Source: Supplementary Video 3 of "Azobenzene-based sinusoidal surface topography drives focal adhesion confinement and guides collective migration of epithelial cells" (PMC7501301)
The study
The authors use laser interference to write smooth, wave-like ridges into thin films of an azobenzene glass (DR1-glass), coat them with collagen I, and study how MDCK II dog kidney epithelial cells grow and migrate on them compared with flat film.

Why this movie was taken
To test signalling pathways that regulate the actin cytoskeleton, using pharmacological inhibitors of ROCK (linked to cell contractility) or PI(3)K (linked to membrane protrusion). Unlabelled cells, greyscale transmitted light, apparently phase contrast. Four panels: top left, ROCK inhibition; top right, PI(3)K inhibition; bottom left, control; bottom right, control on flat film only. In the first three, the left part of the field is the 1 µm pattern and the right part is flat. The methods say the pattern direction is placed vertically in images. Labels appear on the opening frame; a clock reads 70:00 hours at the end. Inhibitor names and doses, frame interval and scale are not given here.

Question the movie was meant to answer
Does inhibiting ROCK or PI(3)K change how the cells arrange themselves and move on patterned and flat surfaces, compared with untreated cells?

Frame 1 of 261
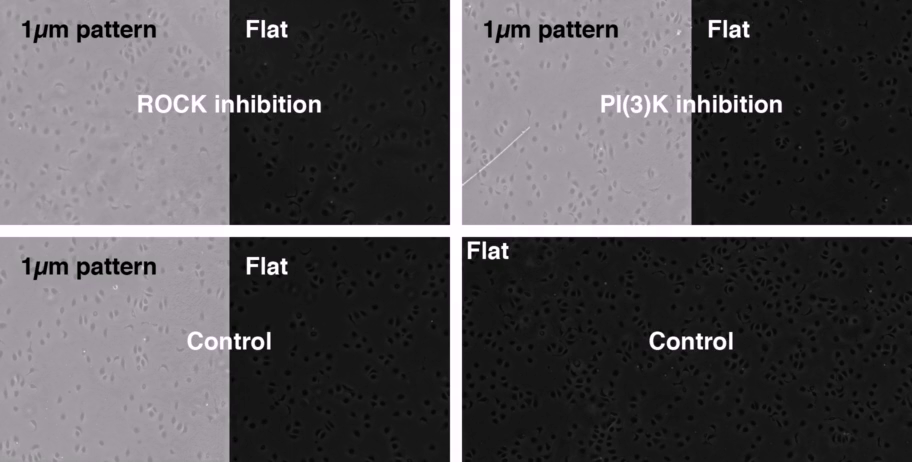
MDCK II cells are kidney tubule epithelium: plated sparsely on collagen I they spread through integrin adhesions, crawl, divide, and join neighbours through E-cadherin junctions until they close into a sheet. Crawling depends on two linked actin programmes. PI(3)K signalling favours Rac-driven branched actin that pushes the lamellipodium outward, while ROCK keeps myosin II active, tensing stress fibres, retracting the rear and pulling on junctions. Ridges 1 µm wide are far smaller than a cell, so each cell spans many of them, and they probably act by biasing where adhesions and actin bundles align. Removing contractility or protrusion tests which one reads the ridges and which one organises the group.

At the start, all four populations are subconfluent, with dark compact cell bodies scattered singly, in pairs and in small clusters. The three split fields hold similar numbers, about 325 to 355 cells each; the all-flat control holds about 1.6 times more. The thin lamellae are barely resolved, so true cell area is hard to judge. Cells already read the ridges: oval bodies lie along the pattern axis in untreated and PI(3)K-inhibited cultures and have little or no axis on flat film. ROCK-inhibited bodies, some crescent-shaped, also follow the ridges but less consistently, though one frame cannot establish a drug effect.

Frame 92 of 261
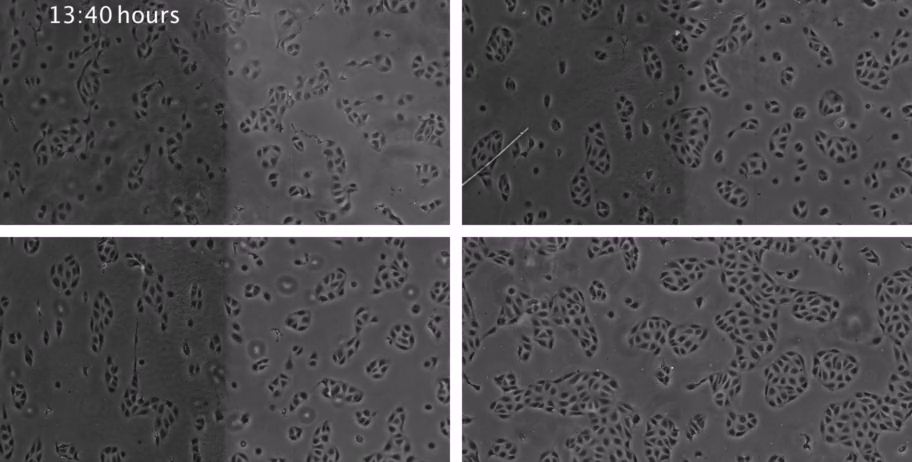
By 13:40 on the clock, the scattered MDCK cells have organised into islands, many of ten or more cells. Cell number has hardly changed in any field, so the islands come mainly from cells crawling together and adhering, not from division.

In untreated cultures, islands on flat film are compact with smooth margins and no common axis, as expected if actomyosin tension rounds the edge. On the ridges most islands and their cells are drawn out along the pattern, though one large island stays round, and cells travel about 1.7 times more along the ridges than across. One chain of cells reaching from a cluster toward another along the ridges has been stretched to a thread and is parting from the upper cluster, so neighbours pull on each other.

PI(3)K-inhibited cells form tight islands, many elongated along the ridges, but on flat film move about 30% more slowly than untreated cells, consistent with weaker protrusion; guidance and cohesion survive. ROCK-inhibited cells are at least as mobile as untreated ones, yet form ragged, loosely strung groups with long thin tails on both surfaces, probably from poor rear retraction. Their bodies still lie along the ridges, while their movement is only weakly biased, so guidance is weakened rather than abolished.

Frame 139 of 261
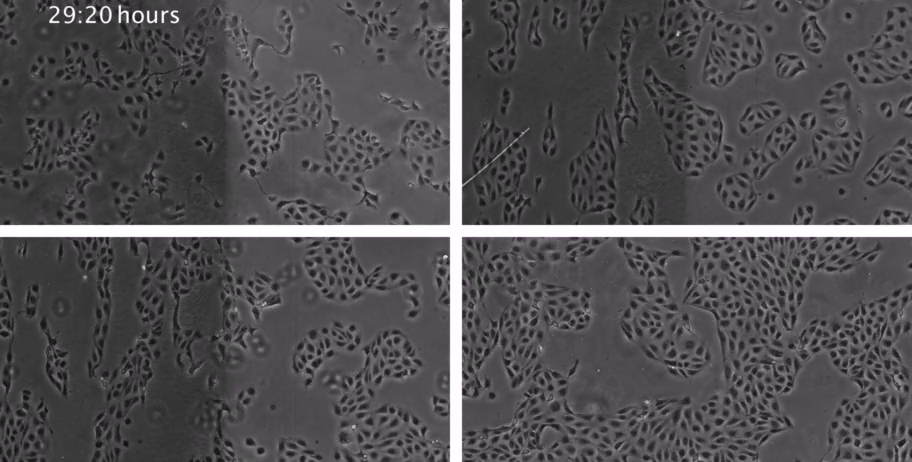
Between 13:40 and 29:20 the MDCK islands merge and spread while cell number rises little, and the ridges now shape whole groups. Untreated cells on the pattern have joined into multicellular strands along the ridges, separated by bare lanes, and move about three times more along the ridges than across. On flat film they form broad crescents and sheets and move as much one way as the other. Junctions probably transmit the ridge bias to neighbours.

PI(3)K-inhibited cells keep ridge alignment: they move about twice as much along the ridges as across. An island straddling the border has gained a pointed end on the pattern, not by reshaping alone: at about 22:00 a spindle-shaped ridge cluster touched the rounded island and fused with it, and the joined group smoothed into a taper. On flat film these cells move only a third to a half as fast as untreated ones with similar cell numbers, so weak motility, not scarcity, probably keeps many islands separate.

ROCK-inhibited groups have also enlarged, but on the ridges they form ragged networks spreading across as well as along the pattern, joined by thin tails. Their bodies have nearly lost the common axis, although movement keeps a weak bias of about 1.6. Collective alignment is more impaired than at 13:40, consistent with contractility being needed to coordinate it. The all-flat control started denser, so its greater coverage is no measure of drug effect.

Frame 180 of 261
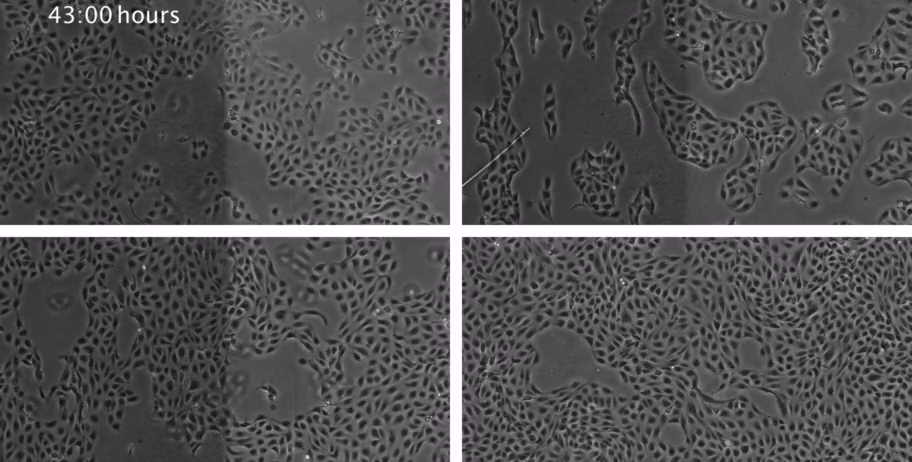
Between 29:20 and 43:00, proliferation takes over from aggregation: untreated MDCK cells in the split field increase by about 60% and pass from separate groups to broad sheets with gaps. On the ridges, strands have fused sideways and filled most lanes between them, so guidance slows rather than prevents spreading across the pattern; bodies and movement still favour the ridge axis. On flat film, cells at several gap margins are stretched into arcs, suggesting tension along the free edge.

ROCK-inhibited cells also increase by about half and cover much of both surfaces. Their ragged networks have merged into broad sheets, about as densely packed as untreated ones, with fewer long tails and little common axis on the ridges. Low contractility therefore seems to impair alignment more than expansion or sheet building, although fading inhibitor is possible.

PI(3)K-inhibited cells lag clearly. They increase by only about 16% and move on flat film at about a third of the untreated speed, so slow proliferation and weak motility both appear to contribute. Narrow strands on the ridges stay isolated, and flat-film islands have partly fused. From about 39:00 one tapered ridge island pulls in its tip and becomes compact, so contraction remains possible.

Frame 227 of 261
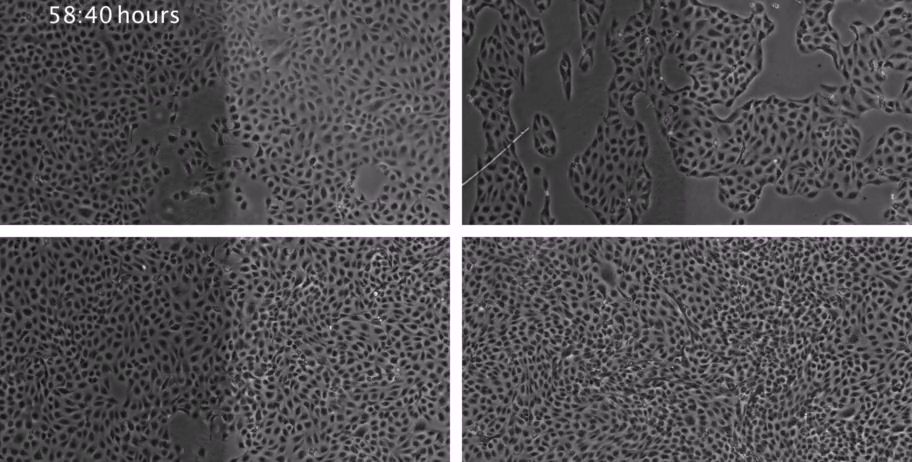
Between 43:00 and 58:40, untreated MDCK cells complete most of the shift from spreading to crowding. Cell number rises by about 60% in the split field, almost every gap closes, and the flat-film epithelium in particular becomes denser, with smaller cell bodies and bright borders where cells probably thicken as they pack. The flat sheets keep local streams of aligned cells without one shared axis. On the ridges the strand pattern is gone, but guidance is not: inside the nearly closed sheet cells still travel about 1.5 times more along the ridges than across.

ROCK-inhibited cells also near confluence, but move at about 60% of the untreated flat-film speed and now show almost no directional bias on the ridges. Gaps remain beside the pattern border. The rounded hole on flat film is new: it opened within the sheet at about 54:00 and widened as margin cells stretched and withdrew, suggesting a local rupture under tension.

PI(3)K-inhibited cells remain behind, but their number rises by nearly half and several islands fuse into cohesive sheets, so the delay is not an arrest. Bare lanes and small spindle-shaped islands still run along the ridges and movement keeps its ridge bias, while flat-film gaps are irregular and edged by stretched, curved cells. Movement remains under half the untreated speed on flat film.

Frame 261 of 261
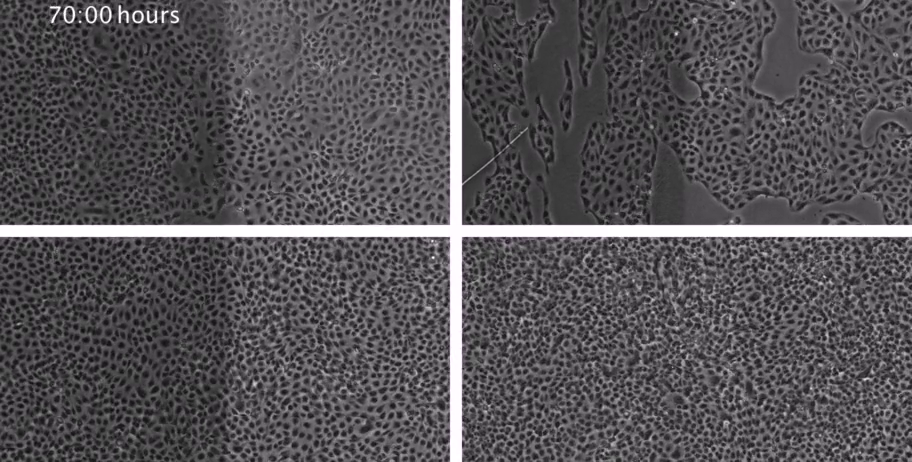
Between 58:40 and 70:00, untreated MDCK cells finish closing their epithelium and shift toward packing. On the all-flat control, the streams of elongated cells give way to small, rounded cells in a dense cobblestone, and cell number levels off. Movement slows by roughly a third to a half but does not stop: cells still shift about half a cell spacing in two hours and slide relative to neighbours, so the sheet is slowing, not yet jammed. Crowding probably causes this, since MDCK cells elsewhere move faster when larger and less dense (PMC5990758). On the ridges, cells look similarly compact, yet their slower movement still favours the ridge axis by about 1.5, a guidance that cell shape no longer shows.

ROCK-inhibited cells close the rounded hole on flat film by about 65:00 and fill most gaps at the border. Cells around the shrinking hole point inward rather than wrapping its edge, which favours crawling over an actomyosin purse-string, unless the inhibitor has faded. Their sheet approaches untreated density, but movement on the ridges has no clear preferred axis.

PI(3)K-inhibited sheets densify and narrow their gaps but still do not close. Long bare lanes and slender cell groups persist along the ridges, while flat-film gaps stay irregular. Overall, collective guidance looks more dependent on ROCK, and rapid coverage on PI(3)K, through both movement and cell number.

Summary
MDCK cells crawl, divide and join through E-cadherin junctions until single cells become a sheet. The ridges probably bias adhesions and actin bundles, and junctions spread that bias through groups. The clock implies 20-minute frames, with the opening still held until about frame 51.

By 13:40, scattered untreated cells had gathered into islands without an increase in number, elongated on ridges and mostly round on flat film. By 29:20, ridge islands had joined into strands separated by bare lanes. Cell number then climbed: by 43:00 strands had fused sideways, and by 58:40 few gaps remained. At 70:00 the sheets were dense cobblestones, slower but still moving, and on ridges movement still favoured the ridge axis although cell shape no longer did.

ROCK-inhibited cells formed ragged groups with long tails by 13:40, then merged into sheets by 43:00 that were nearly closed at 70:00. PI(3)K-inhibited cells kept compact islands aligned with the ridges but moved and multiplied slowly, and gaps remained at 70:00. Contractility probably coordinates groups, while PI(3)K supports expansion through both movement and cell number.

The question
Yes, in different ways, within one field per condition. ROCK inhibition changed arrangement and guidance: groups were ragged and tailed on both surfaces (frames 92 and 139). The ratio of movement along to across the ridges peaked near 1.6, against about 3 in untreated cells, and fell to about 1.1 after 43:00, when untreated cells kept about 1.5. Early mobility was not reduced, and cells still covered the surface. PI(3)K inhibition preserved cohesion and ridge alignment (movement ratio 1.4 to 2.3) but cut flat-film speed to roughly a third to a half of untreated between 13:40 and 70:00. It also delayed proliferation: from 29:20 to 43:00 cell number rose about 16%, against about 60%. The three split fields began with similar numbers, so seeding does not explain the lag. The all-flat control began about 1.6 times denser and is not a fair rate comparison. Counts cannot separate division from loss, and inhibitor potency over time is unknown.

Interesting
1. A PI(3)K-inhibited island straddling the border is pointed on the ridges but rounded on flat film (frames 139 and 180). The point came from a spindle-shaped ridge cluster fusing with a rounded island at about 22:00, then smoothing. Shape may thus record where each part assembled as much as local reading of topography. Confidence in the fusion is high, in the cause moderate. Test with many border islands, traction imaging and E-cadherin disruption.

2. On flat film under ROCK inhibition, a hole opens inside the sheet at about 54:00, widens until about 58:00, then closes by about 65:00 with cells pointing inward. An edge on the ridges also withdraws near frame 205 before advancing again. Residual tension may tear weak junctions that crawling then repairs. Confidence in the events is high, in the cause low. Test with phospho-myosin and E-cadherin imaging and inhibitor refreshment.

3. In the closed untreated ridge sheet, movement still runs along the ridges although cells look rounded (frames 227 to 261), and this bias is nearly absent under ROCK inhibition. Basal adhesions may keep reading topography that cell outlines no longer show, with contractility needed. Confidence in the bias is moderate to high, in the cause low. Test with nuclear tracking, basal actin imaging and ROCK inhibitor added after confluence.

